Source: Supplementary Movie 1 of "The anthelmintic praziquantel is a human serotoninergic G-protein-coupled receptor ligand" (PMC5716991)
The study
Praziquantel (PZQ) is the main drug used to treat schistosomiasis, an infection with parasitic blood flukes, but its molecular targets were undefined. The authors look for receptors that PZQ acts on, using computer docking, receptor binding and calcium assays in human cell lines, and tension measurements on mouse blood vessels. They also film living worms.

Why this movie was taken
It shows the drug applied directly to the parasite, outside the host. Adult schistosomes lie in a petri dish and are filmed first without drug, then after addition of PZQ (1 µM). The methods describe such worms as Schistosoma mansoni, collected from infected mice 6–8 weeks after infection and filmed 24–48 h later on a microscope with a video camera. There is one panel and no fluorescent marker is described; worms appear pale on a dark background. Playback is 10x normal speed. No clock, scale bar or label is visible in the two frames checked, and the moment of drug addition is not stated.

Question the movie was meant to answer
How do the worms behave before and after PZQ is added, and does anything change?

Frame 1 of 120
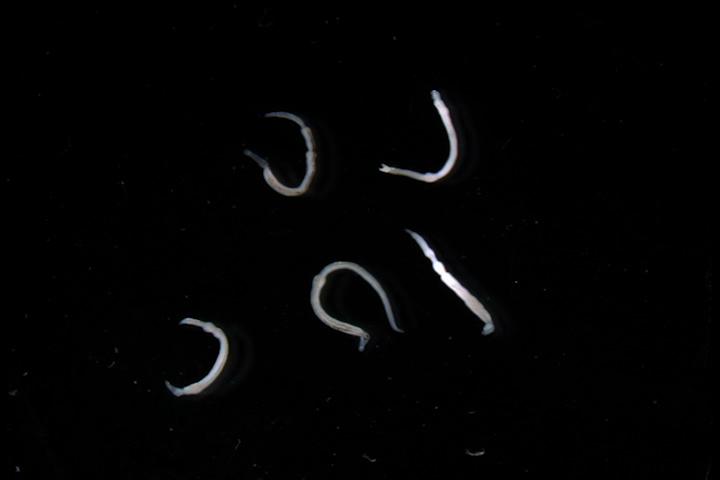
These are adult blood flukes, most or all of them probably males given the stout trunks. The longitudinal folds in the middle worm fit the edges of the gynecophoral canal, the groove in which a male holds a female. A schistosome has no skeleton. Beneath its syncytial tegument, circular and longitudinal muscle layers work against a soft, nearly incompressible body, so circular contraction thins and lengthens a segment while longitudinal contraction shortens it. In other work, serotonin stimulates this musculature (PMC3894222) and acetylcholine largely inhibits it (PMC4055736). In a host vein, such movements and the suckers let the worm crawl and hold on against blood flow.

The experiment asks whether PZQ disrupts this control. In earlier studies the drug caused rapid, calcium-dependent contracture, but how it raised calcium was unresolved.

Here the five worms look relaxed, presumably before drug. Their bodies are extended into slender, open arcs, with tapered ends and, in one, a small fork at one tip that could be the suckers or only a folded tail. Narrow waists beside swollen segments in several worms suggest local contraction, with muscle tone varying along the body as in peristaltic movement. A still frame cannot show that they are moving, but none has the uniformly shortened, tightly coiled form expected of sustained contracture.

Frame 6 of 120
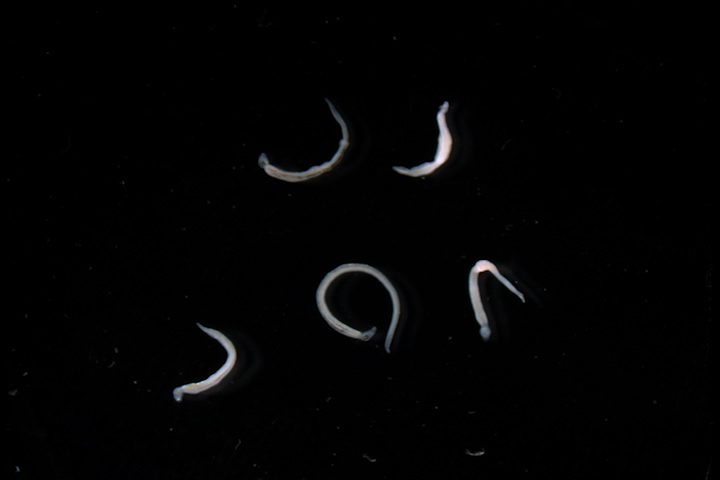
The worms' neuromuscular control is intact: all five change posture, each differently, as expected of spontaneous activity before drug, although the moment of addition is unmarked. The worm at far right folds from nearly straight into a hairpin without obvious shortening, which fits longitudinal muscle contracting on one side while the other side yields. Its upper neighbour instead becomes roughly a quarter to a third shorter and stouter, probably by longitudinal contraction around the body. This is part of ordinary movement, so shortening in one worm alone is not evidence of PZQ contracture.

In several worms the waists and swellings have shifted or smoothed out, supporting transient, local muscle tone. The far-right and lower-left worms keep their blunt, translucent ends, probably the heads, nearly in place while the other end swings. Sucker attachment could anchor them, but is not resolved. The forked tip is no longer evident, so its identity as suckers remains uncertain.

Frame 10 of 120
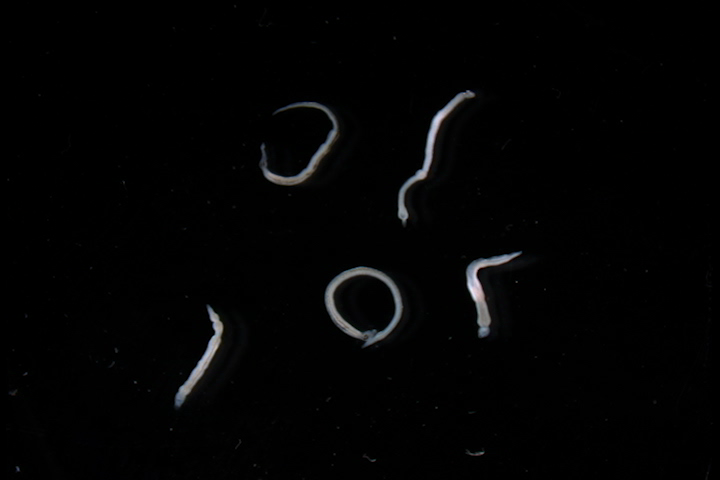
The worms still alternate contraction with relaxation, which argues against PZQ contracture at this point, though the drug's addition is unmarked. The upper-right worm reverses its earlier shortening, becoming over a third longer and much thinner. Its longitudinal muscle has probably relaxed while circular muscle squeezed the body, displacing soft tissue and fluid lengthwise. A worm locked by sustained calcium-driven contraction should not be able to do this.

The far-right worm opens its hairpin until almost straight, then bends again near mid-body while its blunt end stays put. The lower-left worm likewise straightens around a nearly fixed blunt end, and waists reappear toward its free end. Such repeated pivoting strengthens the case for anchorage, probably by suckers.

The upper-left worm also lengthens, by roughly a quarter, as its hind part thins and sweeps inward, so circular squeezing probably accompanies its one-sided bend. The middle worm instead closes into a ring without obvious shortening and then changes little, so its curling looks like bending alone. The lack of synchrony suggests each worm's own neuromuscular activity rather than a shared drug response.

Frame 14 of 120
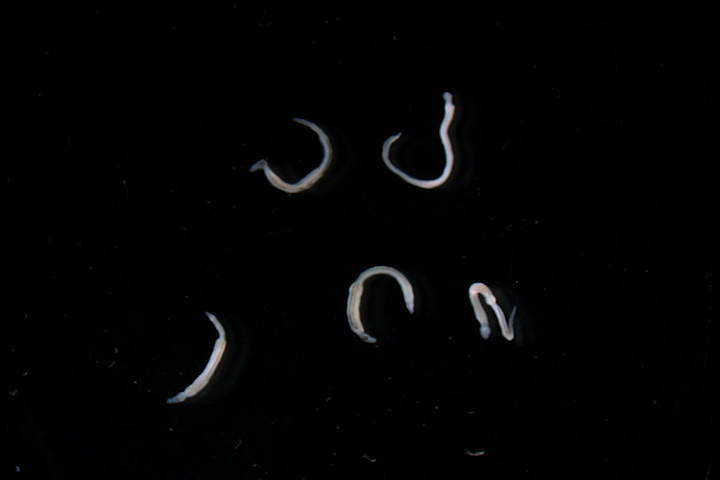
Every worm still bends freely, and flexible control extends along the body, so there is still no sign of drug-induced paralysis. The upper-right worm stays long and slender but swings its free end around into a hook, with an opposite bend nearer the other end. The far-right worm folds again about its nearly stationary blunt end and adds a sharp reverse bend near the thin tip. Opposing bends in one body suggest that longitudinal muscle on each side is activated independently in different segments.

The middle worm holds its ring for most of the interval, then opens it and becomes roughly a third shorter than before it closed, with one half thickened and its folds more visible. The upper-left worm also shortens while turning its blunt end outward. Longitudinal contraction probably drives both changes. An early PZQ effect cannot be excluded, but the other worms do not clearly shorten, and an earlier shortening reversed, so ordinary activity remains the simpler reading. The lower-left worm only curves and draws out its blunt end, which has shifted little.

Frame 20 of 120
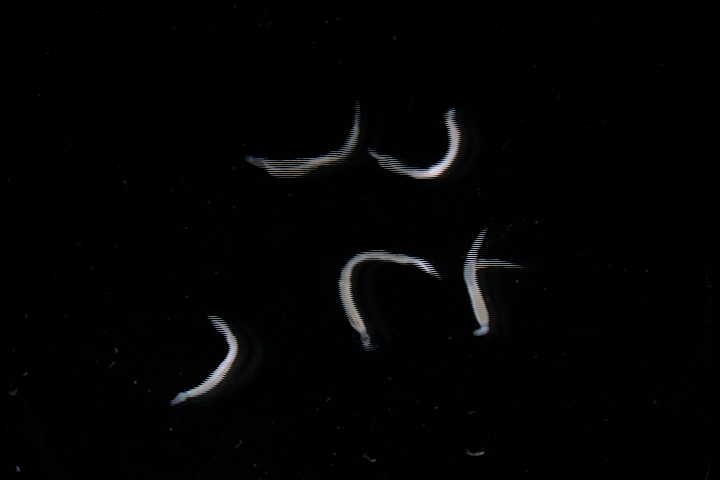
The worms still bend and release in fast strokes, so their muscles can relax as readily as they contract, and PZQ contracture remains unlikely at this point. The upper-left worm first curls its thin end further inward, then flings it outward and opens into a long, shallow L. This probably reflects a switch from longitudinal contraction on one side to relaxation there, aided by contraction on the other. The far-right worm refolds tightly, then swings its thin half open about a blunt end that barely moves. Its apparent fork is one free end caught at two moments, which shows how quickly it moves.

The upper-right worm instead loses its reverse bend and becomes roughly a quarter to a third shorter, thickening mainly in the half nearer its blunt end, as longitudinal contraction would do. It shortened and recovered before, so this is probably part of its normal cycle. The middle worm opens its arc and re-lengthens by nearly a fifth, recovering part of its last shortening, which weakens the case for early contracture there. The lower-left worm only bends more.

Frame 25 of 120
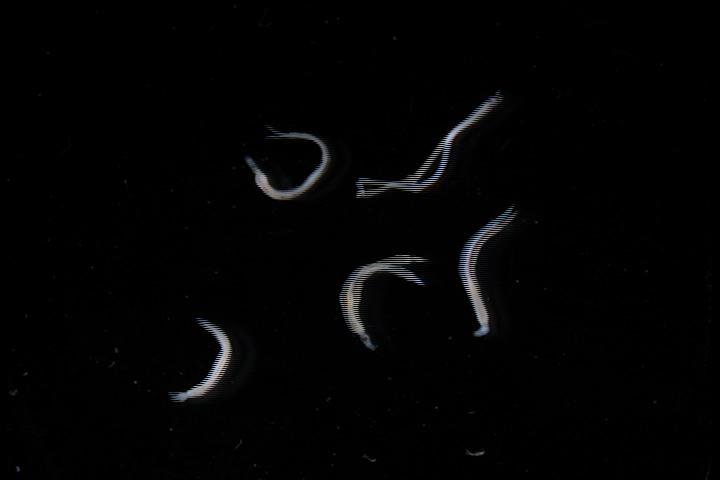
The worms still switch between shortening and elongation, so their muscles are not locked and there is still no sign of PZQ contracture. The upper-right worm swings its blunt end outward, opens its U into a shallow bend and becomes roughly a third longer and visibly thinner. This reverses its last shortening and strengthens the case for a repeating cycle, probably longitudinal relaxation with circular squeezing. The far-right worm also lengthens, flicking its thin half between a sharp elbow and a gentle curve about its fixed blunt end; the doubled outlines are successive positions merged in one frame.

The upper-left worm curls its thin end back into an open ring while lengthening, by roughly a quarter to a third, with a waist behind its nearly stationary blunt end, so circular squeezing and one-sided bending probably occur together. The middle worm shortens slightly as its free end sways, but no shared shortening accompanies it. The lower-left worm changes little beyond a rounder curve and passing waists.

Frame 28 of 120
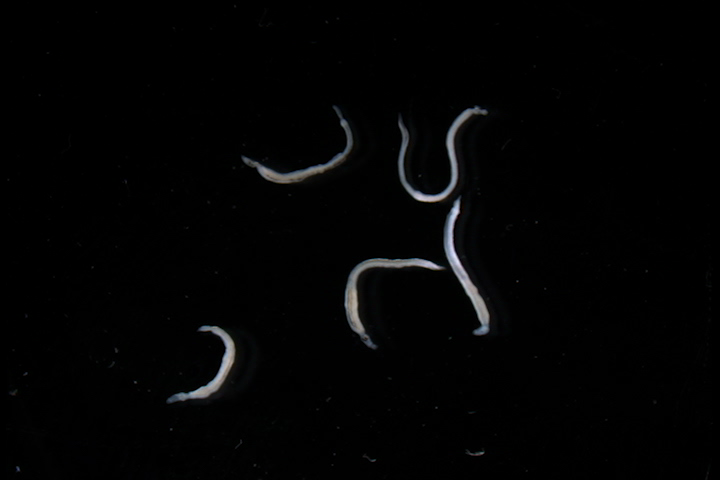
The worms still lengthen and bend, with different parts of one body acting independently, so nothing here suggests PZQ contracture. The middle worm lengthens by roughly a tenth as its curled free half straightens, undoing the slight shortening seen before. This makes an early contracture there still less likely. The upper-right worm folds back into a U while staying thin and growing longer. The tip of its swinging half hooks outward and then points along the limb, so the small segment at the tip probably has its own muscle control. Its opposite end now shows small knobs that could be the two suckers, suggesting, but not proving, that this is the head.

The upper-left worm releases its ring into an open arc, and a waist sets off its thin, translucent tip. The far-right worm sweeps its thin end across a still-fixed blunt end without clear shortening, while the lower-left worm curls inward. The sharper outlines come from the video, not a pause, because postures keep changing.

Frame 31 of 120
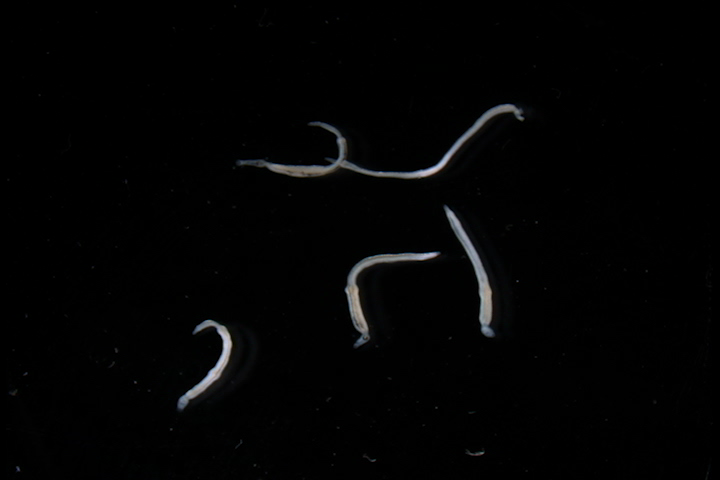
The worms' front and hind ends keep working separately, with no shared shortening, so PZQ contracture remains unlikely. The upper-right worm coils its knobbed end into a loop and then reaches outward, while its thin end swings away until it meets or overlaps the upper-left worm. Its U opens with little change in length, so this is mainly bending, probably through alternating longitudinal contraction on opposite sides. The knobbed end still looks forked, which supports its reading as a two-suckered head, and here it is clearly not anchored.

The middle worm flips its translucent tip from one side to the other about a small knob that hardly moves. That knob is probably the ventral sucker gripping the dish while the head searches, which refines the earlier anchorage idea. Both it and the far-right worm form an abrupt step between a thick front and a slimmer hind body, which suggests regional differences in muscle tone. The far-right worm straightens and shortens only slightly, and the upper-left and lower-left worms curl their free tips inward.

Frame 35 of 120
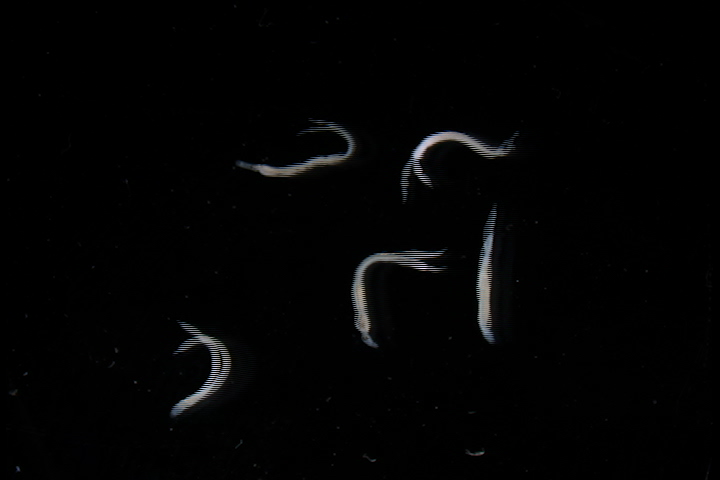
The upper-right worm snaps from its long, thin reach into a stouter arch, becoming more than a third shorter. This is probably longitudinal contraction all along the body, stronger on one side so that it also bends. The stroke is fast: extended and arched postures are caught in one merged frame, and its hind tip keeps swinging afterward. It pulls away without dragging the upper-left worm, so their contact was probably crossing rather than attachment. This worm has shortened and recovered before, so PZQ contracture remains unlikely, though its recovery has yet to be seen this time.

The far-right worm swings upright at nearly unchanged length as its thick-to-thin step smooths out, so that step was a passing difference in muscle tone. In the last instant it too shortens by about a quarter and thickens, again within a single stroke. The other three do not clearly shorten.

The middle worm flips its head tip back across the same nearly fixed knob, strengthening the case for a gripping ventral sucker, while its hind end sways. The upper-left and lower-left worms keep flicking their free ends.

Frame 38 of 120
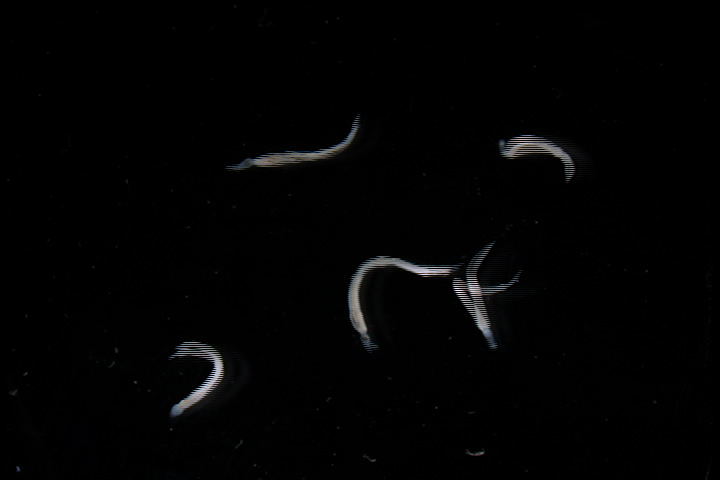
The worms' muscles shorten and re-lengthen quickly, so PZQ contracture remains unlikely, although one worm is still short. The far-right worm contracts to roughly two-thirds of its earlier length, thickens, then lengthens again and whips its thin half sideways about its still-fixed blunt end. This is probably a longitudinal contraction that relaxes at once; the overlapping outlines are successive postures.

The upper-right worm swings its whole body to the opposite side of its knobbed end, which hardly moves, so the knob acts as a pivot. This end moved freely earlier, so its grip, probably by a sucker, seems to be switched on and off. The worm also contracts further and, though it begins to re-lengthen, ends at less than half of its recent reach. An early drug effect cannot be excluded, but neighbours that stay long make a strong ordinary contraction more likely.

The middle worm keeps its head in place while its hind end reaches the far-right worm, with a brighter, thicker patch near the tip suggesting local contraction. The upper-left worm opens its hook, while the lower-left worm only curls.

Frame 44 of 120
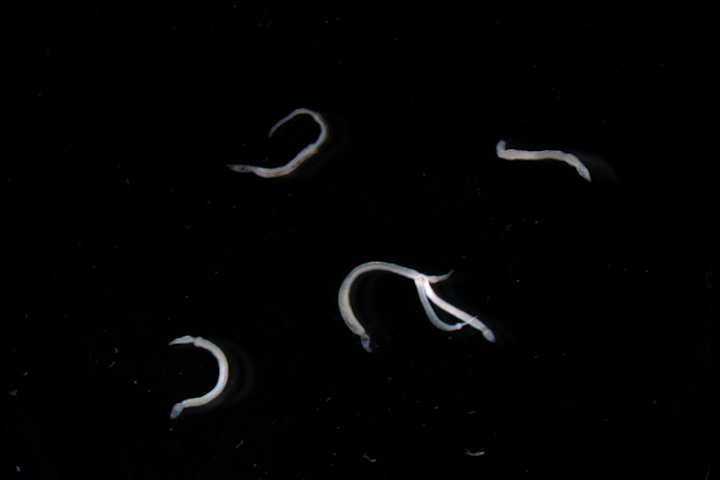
The worms still relax as freely as they contract, so PZQ contracture remains unlikely. The upper-left worm becomes roughly a fifth longer as its hind half thins and curls inward, leaving a thick, folded front half. Circular muscle is probably squeezing the hind body while its longitudinal muscle yields more on one side. The upper-right worm unbends about its nearly fixed knobbed end and lengthens by roughly a third as a waist passes along its rear, then shortens again at the end. It can relax after its strong shortening, though it has not regained its long form, so that worm's case stays open.

The far-right worm folds into a tight hairpin, then stretches both limbs while its fold shifts onto the middle worm's hind end. The pair now cross and may be hooked, so some of the stretch could be passive tugging. This looks like accidental tangling rather than pairing.

The middle worm's knob shows a dark-ringed centre, supporting a ventral sucker. The lower-left worm straightens, then curls again.

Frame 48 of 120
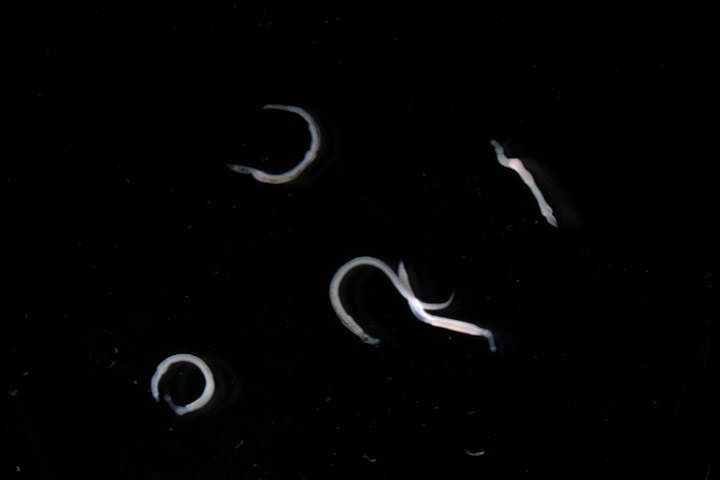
The worms still contract and release within one stroke, so their muscles are not locked. The upper-right worm swings up about its knobbed end, shortens by roughly a third into a stubby arch, then re-extends downward to about its starting length. That release weakens the case for early PZQ contracture in this worm, though it has not regained its longest form. The swellings and waists now along it suggest uneven circular and longitudinal tone, as in peristaltic movement.

The far-right worm opens its hairpin by flipping its thin half across the middle worm, while its head end hooks the other way. The flipped half looks shorter and thicker, probably from longitudinal contraction, although the crossing hides part of it. With the hairpin open, any hooking was temporary, which supports accidental tangling.

The lower-left worm reaches out slightly, then curls into a nearly closed ring without clear shortening, so one-sided bending explains it. The upper-left worm flicks its hind tip outward and partly back, while the middle worm's head tip turns about its presumed ventral sucker.

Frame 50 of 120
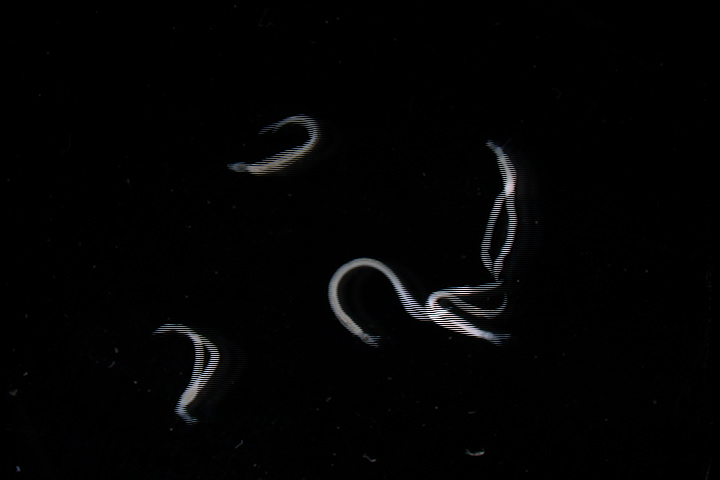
The worms make several fast bending and lengthening strokes at once, so their muscles still relax readily and PZQ contracture remains unlikely. The upper-right worm turns about its nearly fixed knobbed end and becomes roughly a third longer and thinner. Its longitudinal muscle has probably relaxed while circular muscle squeezed, as in its earlier extensions. This largely settles the concern about early contracture in this worm. Its split hind body is two successive postures merged in one frame.

The lower-left worm flings its free end outward from the ring about a nearly stationary opposite end, probably by releasing longitudinal contraction on the ring's inner side. The upper-left worm folds its thin hind half inward with little change in length.

The far-right worm's flipped half first swings upright with a waist, then appears to fold back beside its trunk, stretching out again. Overlap with the middle worm's hind end makes those slim limbs hard to assign. The middle worm's front arch stays in place, showing that its regions still act separately.

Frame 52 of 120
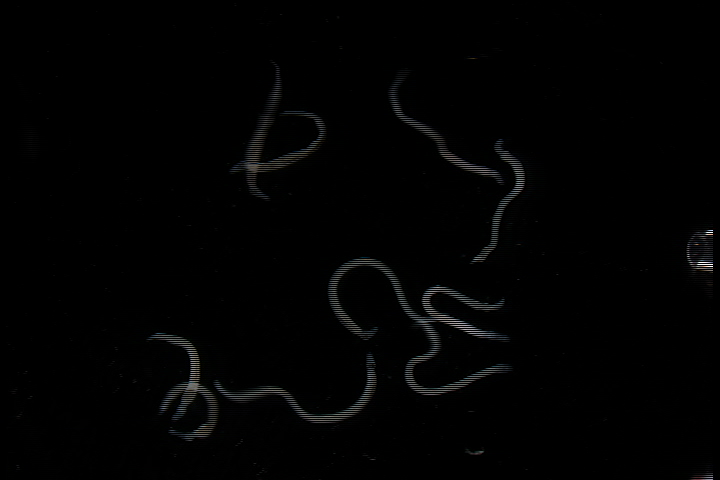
A pipette tip enters at the side of the dish, so PZQ is probably being added here, and the worms are suddenly out of their former positions. Two successive images are merged: one shows the five worms followed so far, the other five slender worms in new places and poses beside the tip. The same piece of debris lies in place in both, so this is very probably the same dish and the same five worms, although individuals cannot be matched. The jump is far too large for crawling. Either the pipette's flow tore the suckers loose and carried the worms, or some footage was skipped.

Up to then the worms still move normally: the upper-right worm bends into a shallow S about its knobbed end, and the lower-left worm keeps flicking, while the middle worm's arch holds still. Their earlier shortenings, even the deep ones, are therefore probably drug-free behaviour.

The displaced worms look relaxed. Four are drawn out, three of them wavy, and one is curled into a ring without obvious thickening, all within the range of lengths seen before. If PZQ has already reached them, sustained contracture has not yet developed.

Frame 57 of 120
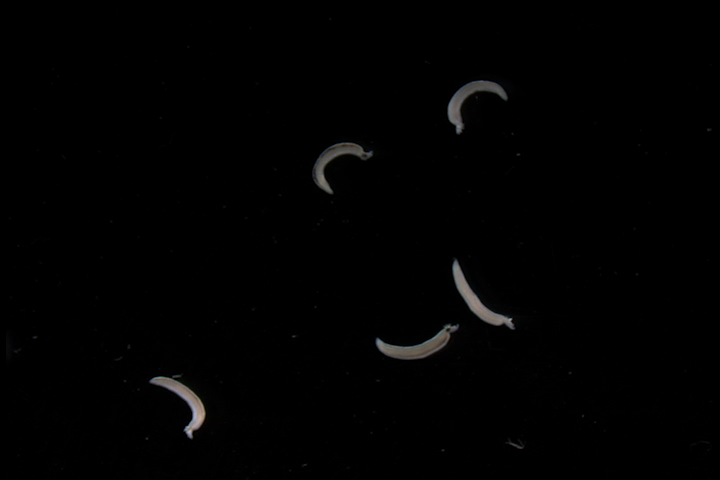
The worms coil first and then go into contracture. With the pipette tip still in view, those fully visible are wound into coils, but their traceable trunks are still about as slender as before, so this is bending without much shortening. They then tumble out of focus and settle as five stubby arcs, about half as long on average as just before and roughly a third thicker. None keeps the thin, wavy form. Longitudinal muscle is probably contracting along the whole trunk, as expected if PZQ raises muscle calcium, which the movie does not measure. Because the coils have opened while the trunks shortened, contraction may have become more even around the body. The narrow heads, with probable oral and ventral suckers, stand out from the swollen trunks.

The arcs drift while largely keeping their shape, in a pattern like swirling medium, so suckers are no longer anchoring them. Before the pipette, one worm became almost this short but quickly re-lengthened, so the telling change is that all five are short together. The first coiling could be a response to the jet or solvent rather than PZQ, and no vehicle control is shown; whether the shortening lasts will help decide. Skipped footage may hide elapsed time.

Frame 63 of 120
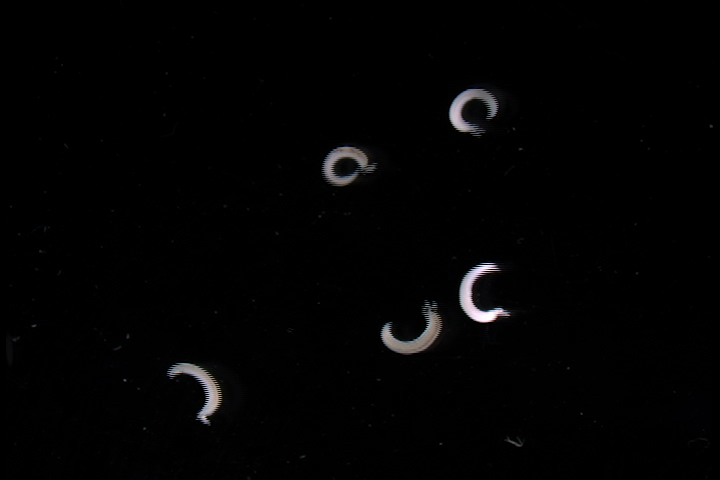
The contracture persists and becomes more one-sided. All five worms stay short and thick while their arcs tighten together, the upper-left worm almost into a closed ring and its upper-right neighbour into a nearly closed C. Length along the body changes little, so the new movement is mainly bending: longitudinal muscle on the inner side is probably now overpowering the outer side. This corrects my suggestion that contraction had become more even around the body.

The tightening is gradual and shared, unlike the fast, independent strokes before, and no worm re-lengthens. That weakens a brief startle from pipetting and fits sustained calcium-driven contraction under PZQ, though solvent remains uncontrolled. The lower-left worm curls least, so timing or exposure may differ.

The narrow heads still jut from the trunks rather than joining the curl, suggesting weaker shortening there. The sudden, uneven brightening looks like lighting or exposure, so it is not evidence of tissue whitening.

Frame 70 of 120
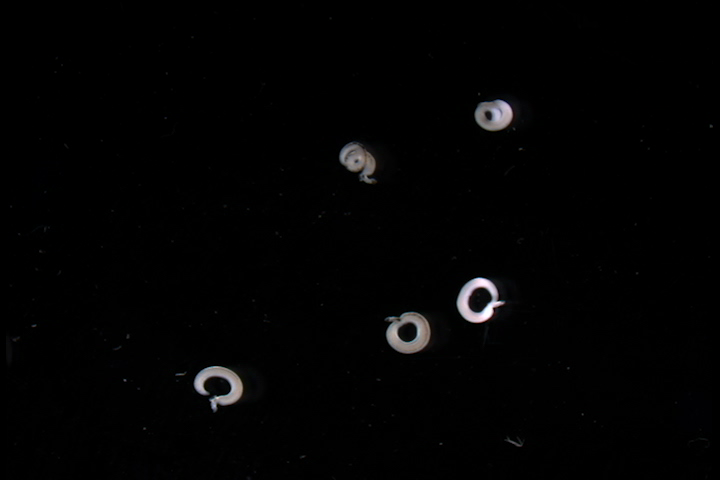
The contracture deepens into coiling in every worm, as expected if longitudinal muscle on the inner side stays active and cannot release. The two upper worms close into rings first, then wind their trunks over themselves into compact spirals. The two lower-right worms close into near-complete rings later, and the lower-left worm follows with a small gap remaining. Its lag therefore looks like slower onset or exposure, not resistance. Trunk length changes little where it can be traced, so the worms are bending further rather than shortening again.

None reopens, unlike the bend-and-release strokes before the pipette entered. This strengthens the case for sustained PZQ contracture over a brief startle, though solvent remains uncontrolled and calcium is not measured.

The narrow heads still project from the rings, with forked tips that are probably the suckers. They shift mostly as the trunk turns under them, so independent head movement is uncertain. None visibly anchors its worm; in a vein, a worm coiled this way would probably lose its hold.

